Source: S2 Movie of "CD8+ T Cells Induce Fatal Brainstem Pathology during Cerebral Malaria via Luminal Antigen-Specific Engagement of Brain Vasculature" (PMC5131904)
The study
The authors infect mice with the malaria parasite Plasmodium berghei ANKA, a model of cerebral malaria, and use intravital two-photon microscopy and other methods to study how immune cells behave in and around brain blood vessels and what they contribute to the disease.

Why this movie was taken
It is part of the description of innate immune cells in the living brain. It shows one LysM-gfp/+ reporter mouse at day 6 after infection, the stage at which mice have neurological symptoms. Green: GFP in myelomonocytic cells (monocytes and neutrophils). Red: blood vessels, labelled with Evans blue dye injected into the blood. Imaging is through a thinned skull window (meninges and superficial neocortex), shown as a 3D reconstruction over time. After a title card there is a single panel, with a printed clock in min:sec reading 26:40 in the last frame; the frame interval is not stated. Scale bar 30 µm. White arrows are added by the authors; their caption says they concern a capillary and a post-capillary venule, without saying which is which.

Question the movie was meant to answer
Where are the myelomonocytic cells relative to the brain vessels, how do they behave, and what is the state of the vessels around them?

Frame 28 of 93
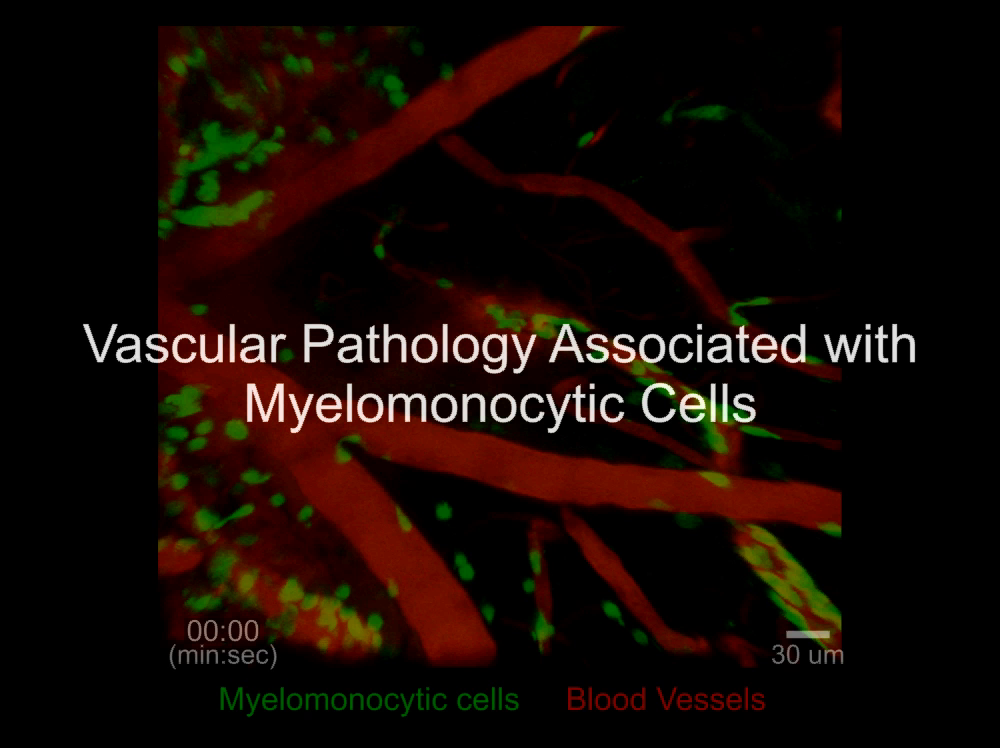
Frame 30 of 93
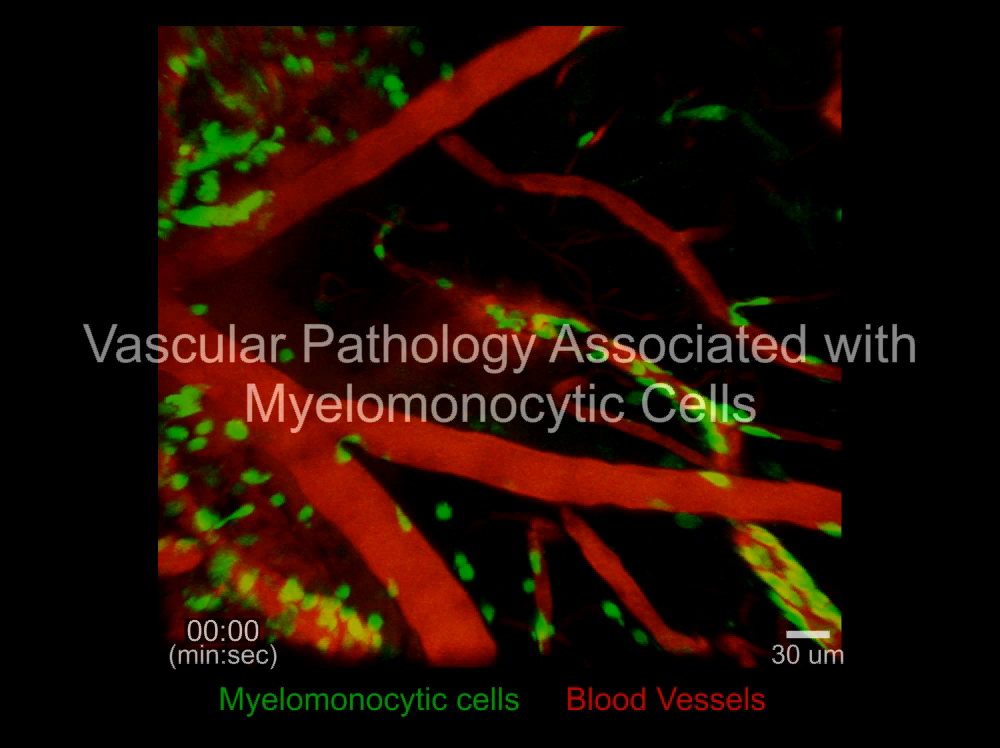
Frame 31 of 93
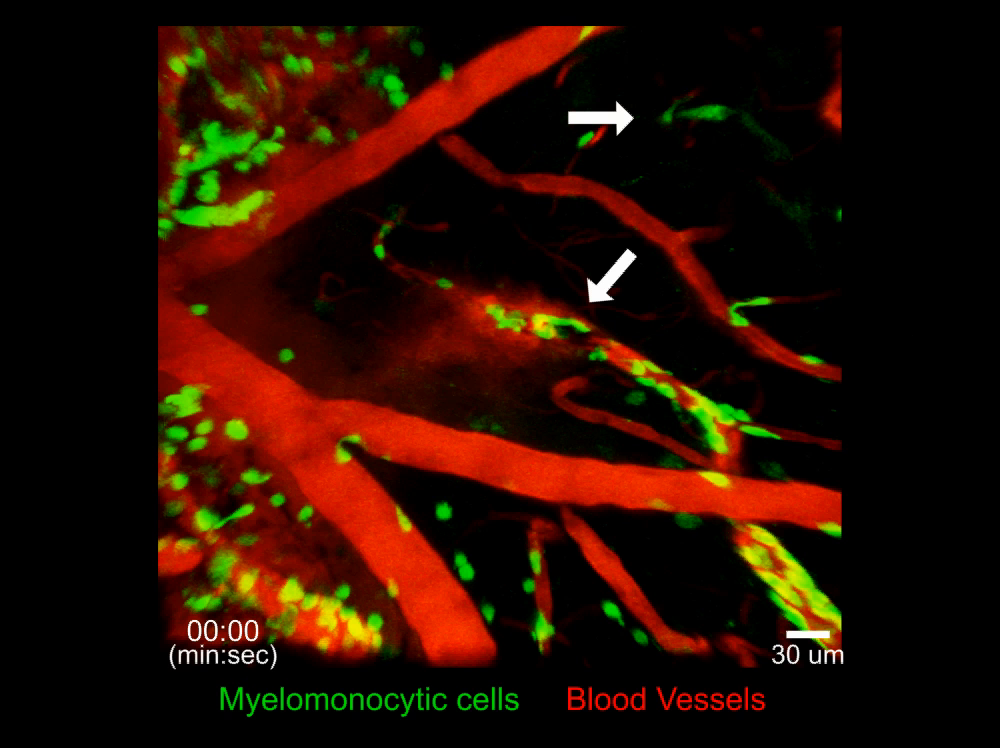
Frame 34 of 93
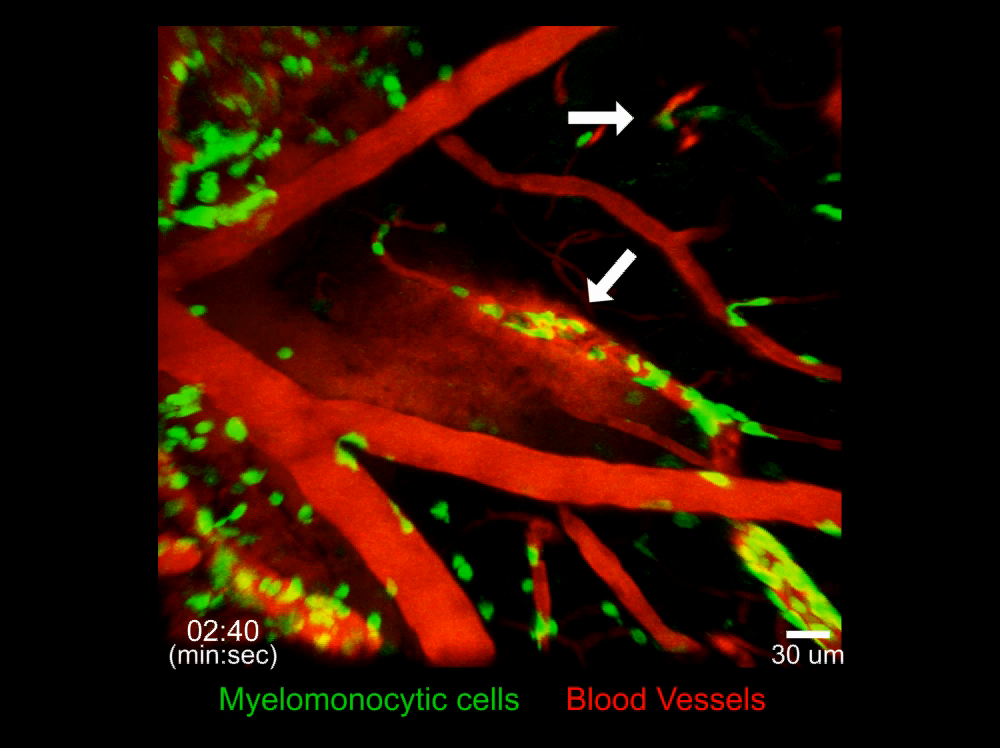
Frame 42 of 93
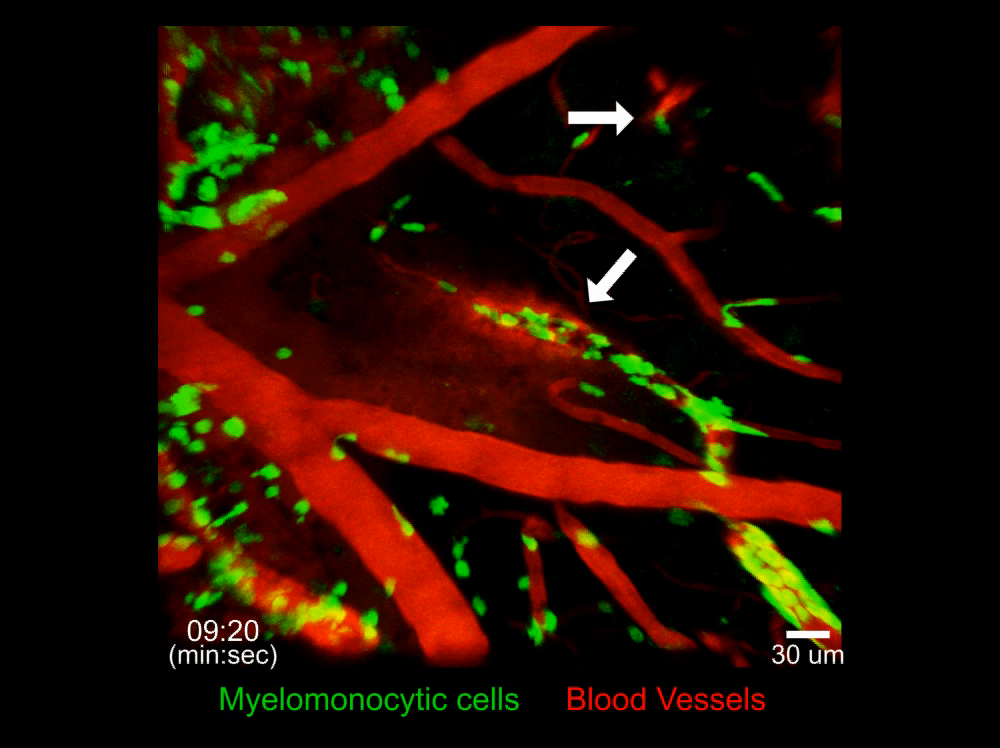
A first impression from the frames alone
Brief focal dye flare at a capillary holding only a few myelomonocytic cells. Frames show: at 00:00 an elongated GFP-positive cell lies in a vessel-like line with almost no Evans blue. Dye appears beside it at 02:40, bursts into an irregular patch with radiating arms at 05:20, and has shrunk strongly by 08:00, leaving a small bright remnant that persists. Nearby fine vessels do not flare in step. Established: Evans blue largely follows plasma albumin. Inference: a cell-plugged capillary may have reopened and briefly leaked into a perivascular sheath. The rapid loss of the patch would then need drainage, dilution or resealing within a few minutes. The arms could also be several short capillary branches refilling at once, which would be reperfusion and not leakage.

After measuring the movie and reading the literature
Capillary dye leak that fades within minutes
In one mouse with cerebral malaria, one tiny brain vessel containing an immune cell appears to spill a puff of blood dye over about four minutes, and most of it fades within the next few minutes; a local shift of the imaged depth has not been fully ruled out.

What cannot be tested comes first. The published file is a rendered projection sampled every 80 s. Without the raw z-stack and a label for the vessel wall, leakage cannot be cleanly separated from a local depth shift, and without line scans no blockage or restart of flow can be shown.

What is seen is one event, at the one arrowed capillary, in one mouse. An elongated GFP-positive cell and two faint red segments are present at the start. Over five successive images the segments brighten as tubes, acquire a blurred halo and merge into a ragged patch, growing from about 36 to at least 2,260 square micrometres by 05:20. The patch halves in roughly 2.7 minutes and leaves a streak and a spot. The first reader's observation is right.

One trap was cleared: the frame stamped 26:40 matches the first image (correlation 0.975), not its supposed neighbour (0.793), so it is almost certainly the first volume placed last; the file then loops.

Leakage is the better reading, at about 0.6. The tubes come first, but their width then rises from 7.7 to 22 micrometres and falls back, with a diffuse surround; near-saturated pixels may exaggerate this. The large vein loses only 2% while the patch halves. Two of three fine-vessel regions elsewhere stay bright as the flare collapses.

Several measurements point the other way. All three fine-vessel regions brighten during the rise, and the dimmest peaks weakly at nearly the same time. The green cell and two dim green structures nearby fade in place together. Faint capillaries in this corner, and a hairpin bend mid-field, vanish and return. A local depth change therefore remains possible, at about 0.2, perhaps on top of a smaller leak.

Mechanism is untested. No plug is seen to leave. Fast fading does not require drainage or resealing; dilution of an albumin-sized dye would do once supply slows (inference from a recalled diffusivity). The paper's depletion experiment gives no support for these cells being required for leakage.

No second case was found in five other movies, three of them searched by detector, with some hits not inspected individually. The nearby venule plume also waxes and wanes.

The authors marked this spot as capillary leakage without describing its time course in the passages read. An earlier intravital study of this model reports leakage from venules but not capillaries. What is left as new is the minutes-long time course of a single, already reported leak.

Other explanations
1) Local depth shift, alone or exaggerating a small leak (0.2). For: in-place fading of the green cell and 2 of 2 dim green structures; 3 of 3 fine-vessel boxes brighten during the rise, one peaking weakly; capillaries in this corner come and go. Against: 2 of 3 boxes stay up as the flare falls about tenfold; the same arms persist while width and halo change.
2) Pure reperfusion of several branches (0.13). For: two faint segments pre-exist and brighten first. Against: ragged diffuse halo and tripled width, allowing that near-saturation inflates width.
3) Laser injury or microbleed (0.05 as the trigger; it would still be a leak). No low-power control exists; untested.
4) Display, loop or compression artefact (0.02). The rise and fall spans many unique images, and the vein does not follow.
5) Causation by GFP cells: untested. Other GFP-occupied fine vessels are seen by eye without a flare, but were not counted. Leakage after depletion of these cells was not marked as significantly lower in Fig 2E; that is whole-brain dye, not this event.

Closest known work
Nearest opened: PMC5131904 (the source; same event marked as capillary leakage). What is left as new: only its time course, in one event.
PMC3486917 (opened, passages): intravital confocal imaging of PbA-infected mice; Evans blue leaks from postcapillary venules 'but not capillaries', and some microvessels are occluded with focal absence of dye. Same: focal Evans blue leak, plugged vessels. Differs: no capillary leakage; no minute-scale rise and fall in the passages read.
PMC4256476 (opened, passages): Evans blue leakage beside venules with arrested leukocytes; leukocytes not seen arrested in capillaries.
PMC4102563 (opened, passages): two-photon monocyte rolling and adhesion in ECM venules; no dye flare in passages read.
Not opened, search openings only: PMC10495839 and PMC12340613 (transient capillary stalls), PMC11710454 (neutrophil plugs in Alzheimer mice), PMC3197572 (laser-made cortical microhemorrhage).

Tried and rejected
Frame 61 as end state: rejected, it is the first volume misplaced. Global gain or bleaching as cause of the fall: rejected, vein falls 2% while the patch halves. Lateral drift: under 2 px by 08:00, about 6 px by the end. Axial shift: not excluded; controls are mixed. Plug crawling away: not seen, the cell fades in place. Flare search in S1, S6, S9: no convincing second case, but S6 hits and S1 ear hits were not inspected one by one. First scale measurement was wrong and replaced. One literature search returned unrelated physics papers.

